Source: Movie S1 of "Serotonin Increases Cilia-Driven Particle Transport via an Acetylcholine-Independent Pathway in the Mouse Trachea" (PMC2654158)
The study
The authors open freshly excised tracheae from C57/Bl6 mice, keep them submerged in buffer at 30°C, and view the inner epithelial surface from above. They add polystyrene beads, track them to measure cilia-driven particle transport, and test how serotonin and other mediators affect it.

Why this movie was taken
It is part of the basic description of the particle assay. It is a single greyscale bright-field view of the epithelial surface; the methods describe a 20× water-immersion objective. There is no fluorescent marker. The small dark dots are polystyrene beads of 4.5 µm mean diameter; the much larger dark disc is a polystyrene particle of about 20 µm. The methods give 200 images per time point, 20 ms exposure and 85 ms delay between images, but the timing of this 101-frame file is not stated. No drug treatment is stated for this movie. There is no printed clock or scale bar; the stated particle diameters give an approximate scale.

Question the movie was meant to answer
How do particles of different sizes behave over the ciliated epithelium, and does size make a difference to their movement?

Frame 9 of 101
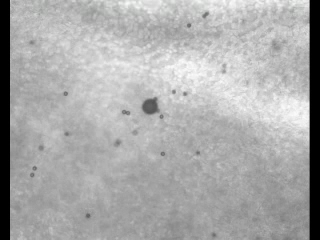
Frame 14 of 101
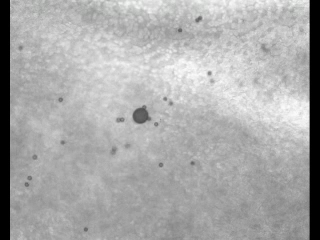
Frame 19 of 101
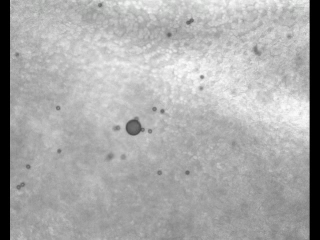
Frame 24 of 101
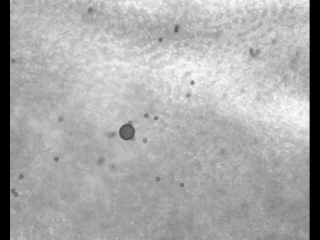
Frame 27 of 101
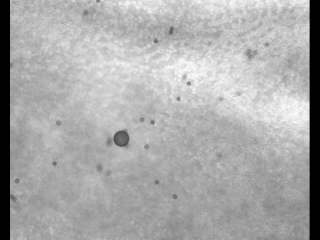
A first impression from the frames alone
Small beads defocus repeatedly in one fixed patch that overlaps the slow zone. Seen: several unrelated beads are sharp upstream and blur on entering the same area. These are the single bead and doublet ahead of the sphere (about frames 9-29), the sphere's leading doublet (18-32), the two beads behind it (29-47), and later singles and a loose pair (66-83). Some sharpen again further on, such as the leading doublet by frames 37-43. Repetition at one place points to tissue relief or a standing vertical flow rather than random height changes. The sphere behaves the opposite way: it is soft in frames 1-7 beside sharp beads, and crisp from about frame 14 while nearby beads blur. Inference: the surface may fall away here, so near-surface beads drop below focus while the sphere's higher equator enters it. The sphere's near-stall and the 4-6 µm per step bead speeds lie in the same patch. A shallow hollow with slow flow would link observations the notes treat separately; an upwelling that lifts beads would be the alternative.

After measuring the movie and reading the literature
Bead blur marks a dip in windpipe lining
In one film of an opened mouse windpipe, all 11 small-bead tracks through one spot were blurred there compared with before or after it, while a much larger ball was sharp there; a shallow dip in the tissue would explain this, but no height was measured and the small beads do not slow down as the ball does.

No tissue height was measured, and the one independent test of relief, the sharpness of the bare tissue, gave no support. What follows is what remains after that.

Beads carried by cilia should stay near the epithelium, so under a fixed focus their blur can report the height of the ground below. The blur here is real. In one patch, bead edges were softer than before it in 7 of 7 tracks and softer than after it in 6 of 6; all 11 tracks had at least one such comparison. Ten of 11 fell below a gradient of 20, against 0 of 11 control tracks at the same rows to the right and left. With each track's own mean removed, other beads at a place still predict sharpness beyond 500 shuffles. Blur is equal along and across motion, so speed does not cause it. The tissue does not drift, and the patch persists in all quarters of the movie.

The cause is inferred. Bead profiles change as if crossing focus, with unlike blur at the upper right and in the patch. The single large sphere, whose centre sits higher, sharpens on the way in, which fits falling ground and not rising beads. Two things count against a simple reading: the sphere starts sharpening before nearby beads blur, and it stays crisp at the exit while beads partly recover. Movie S2 has its own fixed blur band with the same order of profiles, present in 4 of 4 time quarters. I give the dip about 0.75.

The slow-flow link fails. At the sphere's stall site, 6 of 6 small-bead tracks move at 4.3-6.3 px per picture against a field track median of 5.0. Only the sphere nearly stops; why is untested. Bead velocities diverge in the patch in 9 of 9 box positions, which speaks against upwelling but leaves sinking beads as a live rival, alone or with a dip.

Of the source figures, 1-4 and 7 were opened; none plots position or focus within a field. The trachea is a curved trough, fields lie between cartilages, and sections show a curved surface near cartilage, so relief is ordinary. The nearest opened paper already reads bead height from bright-field sharpness, with calibration (PMC9719552). What is left is an uncalibrated example in two movies. A focal series of the bare field would settle it.

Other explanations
1. Beads sinking in the fluid over flat tissue, or sinking plus relief: about 0.15. For: horizontal divergence in the patch is +0.077 per picture (track bootstrap 0.03 to 0.15, 12 tracks), positive in 9 of 9 shifted boxes (0.016-0.077) and in all 12 leave-one-track-out fits (0.062-0.103); near a wall that implies downward flow. Against: downstream sharpening needs beads to rise, but exit divergence is not negative (+0.021, interval -0.02 to 0.07). Not separable from relief without heights.

2. Upwelling that lifts beads: about 0.03. Against: positive divergence, and lifting should soften the sphere, which sharpens. The sphere argument is n = 1.

3. Random heights or focus drift: under 0.02. Against: place-locked in all quarters, shuffle test.

4. Motion blur, codec or local haze: about 0.03. Against: blur is equal along and across motion; sphere crisp in the same patch. Codec smoothing was not tested separately.

5. Slow flow in the hollow stalls the sphere: about 0.05. Against: 6 of 6 bead tracks at the site move at 4.3-6.3 px/picture. For: bead next to the sphere at 3.6-3.9 in frames 36-38, which may be the sphere's own drag. Cause of the stall untested.

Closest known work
Nearest opened: PMC9719552 (keyword passages): bright-field image-gradient sharpness, calibrated by a focus sweep, gives heights of 2.8-4 µm magnetic particles. Same: blur as height for similar beads. Differs: flat substrate, calibrated. Left as new: only that cilia-driven beads in this assay show a place-locked blur map, uncalibrated, in two movies.
PMC3953516 (keyword passages): same bead assay, between two cartilages, 20x; no focus map in passages seen.
PMC5145217 (keyword passages): same assay; no match for focus, focal or cartilage.
PMC5510807 (keyword passages): beads beside nasal cilia viewed side-on; speed index, not relief.
PMC10234078 (not opened, abstract beginning): cartilage rings undulate the tracheal wall and perturb flow, in models.
PMC12779159 (not opened, abstract beginning): simulated 3D ciliary transport.

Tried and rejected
Bare-tissue texture as a test of relief: no support. Bead sharpness against speed: rho -0.05. First shuffle null kept track means and was too weak (r 0.625, null maximum 0.495); replaced by a mean-removed test. Motion blur: rejected by equal widths along and across motion. S2 speeds were quantised and are not used. Background match of S1 and S2 inconclusive (peak 0.07). First S2 script gave no output. The claim that sphere and beads change together was too strong: the sphere leads and does not reverse at exit. Its two small later maxima are not relied on.

